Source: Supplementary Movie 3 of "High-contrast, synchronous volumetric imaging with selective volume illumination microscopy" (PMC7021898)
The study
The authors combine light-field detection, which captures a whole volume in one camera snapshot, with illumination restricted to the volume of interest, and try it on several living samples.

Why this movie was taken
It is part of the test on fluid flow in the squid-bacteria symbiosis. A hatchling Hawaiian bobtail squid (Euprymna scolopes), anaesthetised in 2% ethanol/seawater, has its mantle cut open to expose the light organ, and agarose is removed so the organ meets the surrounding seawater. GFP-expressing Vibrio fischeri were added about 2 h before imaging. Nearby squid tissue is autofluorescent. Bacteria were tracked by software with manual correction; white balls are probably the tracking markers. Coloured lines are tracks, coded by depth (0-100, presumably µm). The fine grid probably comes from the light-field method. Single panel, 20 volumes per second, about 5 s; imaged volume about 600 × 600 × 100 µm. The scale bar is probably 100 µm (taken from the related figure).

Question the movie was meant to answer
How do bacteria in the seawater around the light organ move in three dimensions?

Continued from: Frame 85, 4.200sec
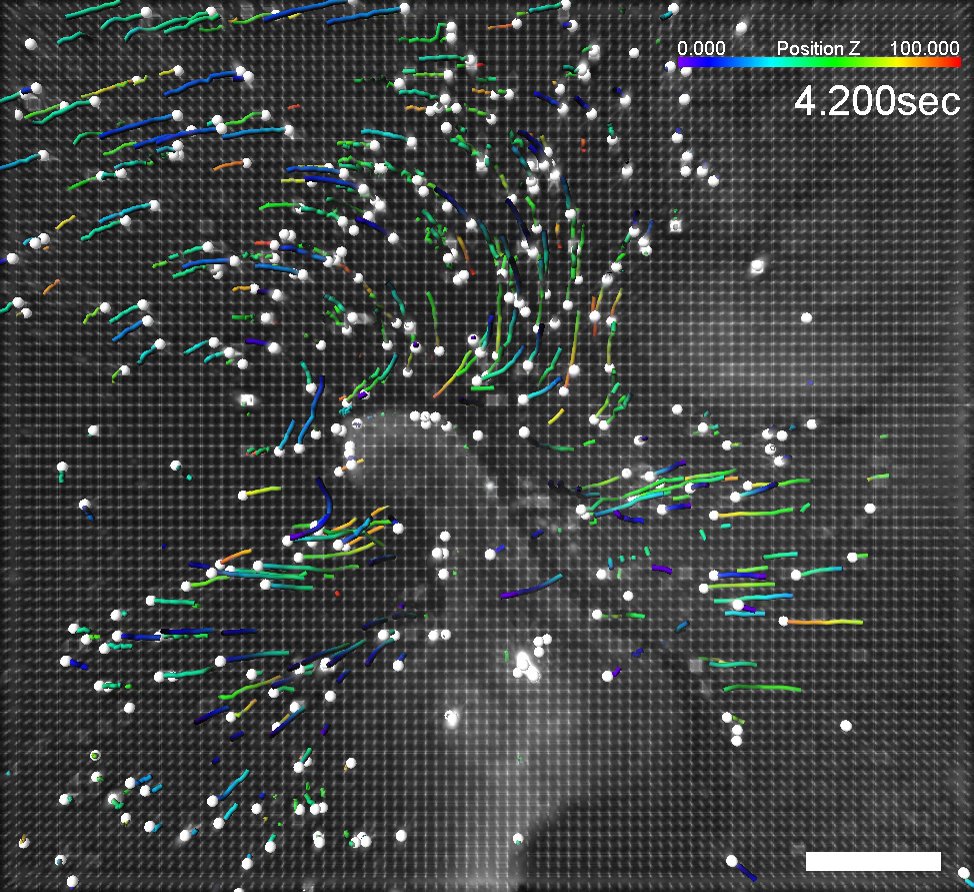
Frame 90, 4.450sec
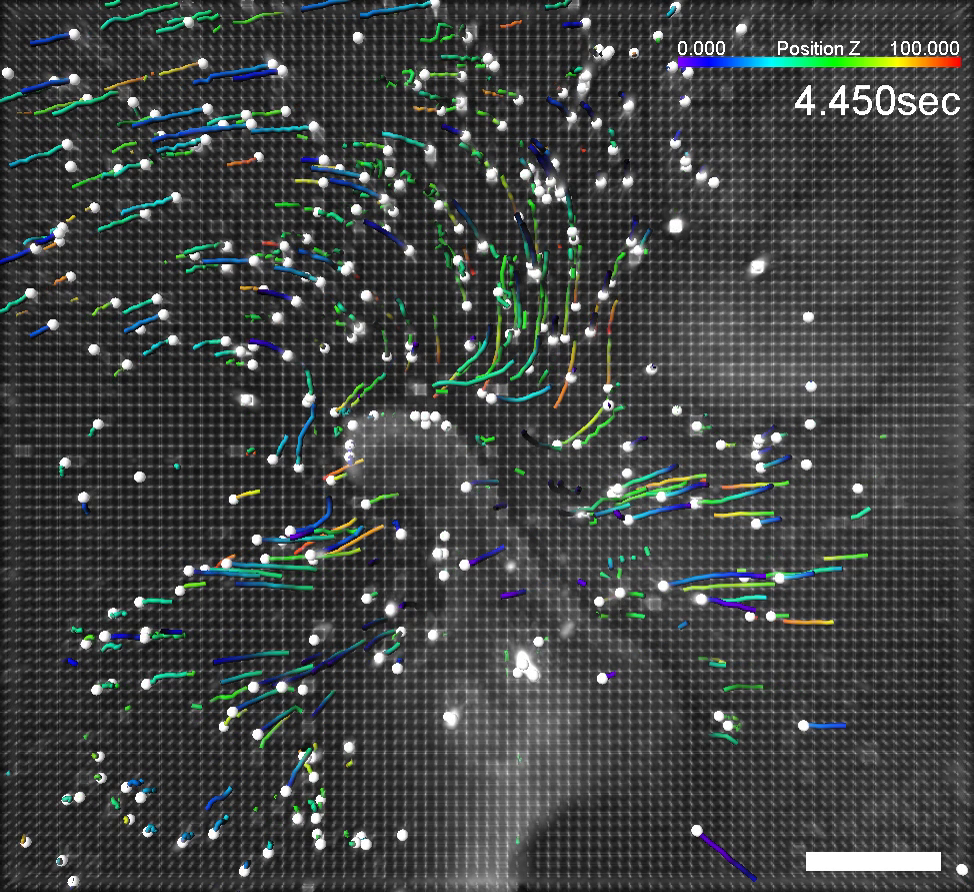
The appendage's cilia draw water from well toward its base, not only from around the tip. On the convex side, two low-lying bacteria far basewards approach at about 125-135 µm/s. The deeper one moves obliquely tipward, strengthening the earlier evidence for convergence from that end.

At the tip, a mid-depth bacterium completes the turn, running along the blunt end toward the concave side at about 150 µm/s and slowing before it is lost. It stays near mid-depth, so water need not rise over the tip to pass it. On the convex shoulder, other cells bend toward the neck at more than 100 µm/s.

A very low-lying bacterium moves about 20 µm from mid-shaft toward the concave side, at roughly 80 µm/s, and its track deepens on the way. It nears the concave edge but does not emerge, so passage beneath the shaft remains probable rather than proven, and nothing yet shows capture.

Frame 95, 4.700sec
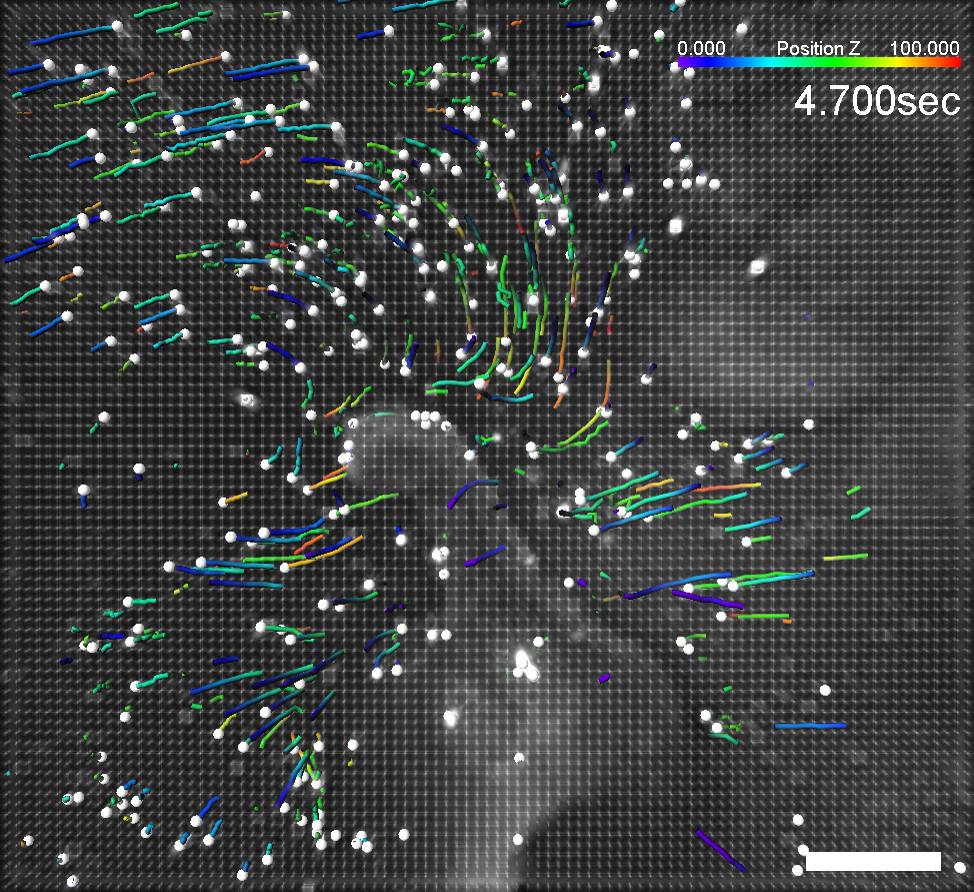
Water from the convex side most likely dives as it meets the appendage and passes beneath the shaft. A low-lying bacterium runs toward the flank and its track deepens to very low Z just before it is lost at the tissue edge. Nearer the neck, another continues over the shaft toward the concave side at roughly 100-120 µm/s, also deepening as it bends baseward. Its track now spans nearly 40 µm but ends within the tissue outline. The deepening begins on the approach and repeats in different cells, which favours steady diversion under the shaft, although depth error near tissue remains possible and no cell has been followed out the far side.

On the convex shoulder, a mid-depth bacterium that was heading baseward turns in toward the neck at about 135 µm/s. Concave outflow continues at about 60-85 µm/s and the return stream at about 65-90 µm/s. A bright spot on the flank gains a marker only now, which again points to intermittent detection rather than capture.

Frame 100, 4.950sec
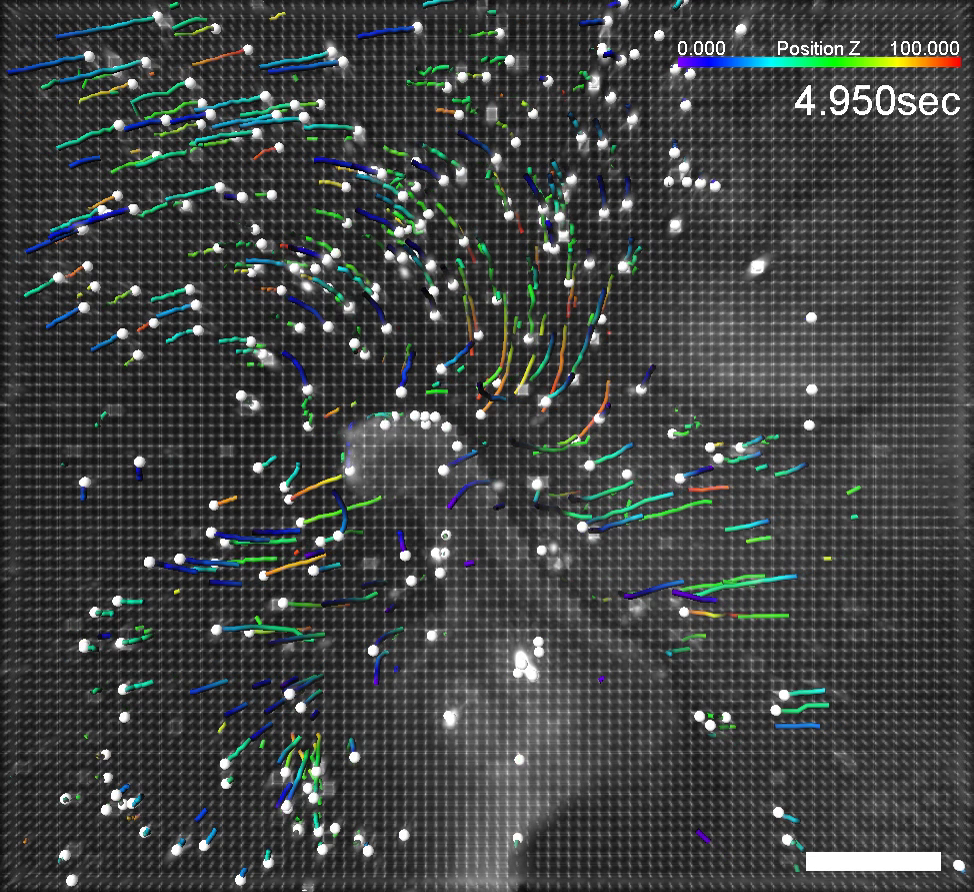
The appendage's cilia probably also draw water beneath its blunt end, not just beneath the shaft. A low-lying bacterium moves about 20 µm from the convex shoulder to within the tip's outline, at roughly 80 µm/s, slowing at the end. Across the tip, another low-lying cell runs baseward along the concave face and then bends outward at about 65 µm/s. The two could mark entry and exit of one deep stream, but no cell joins them. Higher up, a mid-depth cell whose track starts at the neck heads outward at about 130 µm/s.

Well toward the base, neighbouring cells approach the convex side in parallel, one at about 120 µm/s. The return stream continues at about 55-90 µm/s. Over these 5 s, then, the appendage sustains a three-dimensional current that delivers bacteria, carries many past and recirculates others. It kept its pattern except for two interruptions of about 0.15 s, each with a jerk of the organ, and no third has come. Tip-margin tracks still resemble edge detections, and no cell has clearly been captured; colonization is too slow to judge here.

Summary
The squid's light-organ appendage sits in a sustained current, probably driven by its own beating cilia, which are not visible here. Earlier work showed that such cilia draw bacterium-sized particles toward this tissue (PMC9632347). From 0.25 s, GFP-labelled *Vibrio fischeri* moved toward the convex flank and the tip, then away from the concave side, typically at 80-150 and at most about 200 µm/s. Neighbours moved in parallel and later cells repeated earlier routes (2.5 s), so water carried them more than swimming did. Inflow sped up toward the tissue, mainly near the tip, and outflow fell from about 130 to 20-30 µm/s as it spread, so the drive lies on or near the organ. The fastest outflow, however, lay some 70-120 µm off the concave face, so other ciliated surfaces may contribute. Some outflow curled into an eddy beyond the tip and returned toward it (2.1-2.3 s). Twice, at 0.85-1.05 and 3.1-3.3 s, the organ jerked, its tip swinging 10-12 µm toward the convex side; inflow slowed or briefly reversed, recovered within about 0.15 s, and the tissue then crept back over about 2 s. Still markers at the tip were mostly edge detections, and no capture was shown.

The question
The movie answers this partly. Bacteria converge on the appendage from beyond its tip and along its convex flank, turn round the tip or apparently pass the shaft, and leave obliquely from the concave side; some recirculate. Lateral routes are clear at 1.35, 2.5, 3.7 and 4.95 s, with single cells turning round the tip at 4.0-4.45 s. Depth is less certain: inflow, outflow and return stream each span several levels, and some tracks change Z near tissue, where errors are likely. From 2.95 s, low-Z cells entered the shaft's outline from the convex side, probably passing beneath it, though the Z scale does not say which face is underneath. No bacterium was followed round the whole eddy or fully across the shaft. Speeds assume a 100 µm scale bar. Five seconds cannot show recruitment or colonization.

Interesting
First, the two jerks show that the current is not driven by cilia alone. I am confident of the movement and the stalls, because both tissues shift in different directions and the water responds. The cause is a guess: the 2.2 s gap and water slowing just before the tissue swings suggest a weak mantle or heart contraction in an incompletely stilled animal. Longer recordings with mantle and heart movement tracked would test this.

Second, the eddy could give missed bacteria another pass at the tissue, while jerks shift the streamlines. Others have proposed that recirculation reprocesses the same water and that appendage movement and breathing reduce this (PMC9632347). I am confident that water recirculates, but not that this helps the symbiosis; the opened mantle may shape it. Tracking beads and bacteria through many jerks, with and without ventilation, would help.

Third, flow apparently passing beneath the shaft could expose more epithelium to bacteria. I am moderately sure, because several tracks change depth on approach but none emerges. Imaging from a second angle with inert beads would separate real descent from depth error. The still spots on the concave face moved with the tissue when it jerked, so they are not free cells in slow water; bacteria-free controls and mucus staining would separate attached cells from autofluorescence.

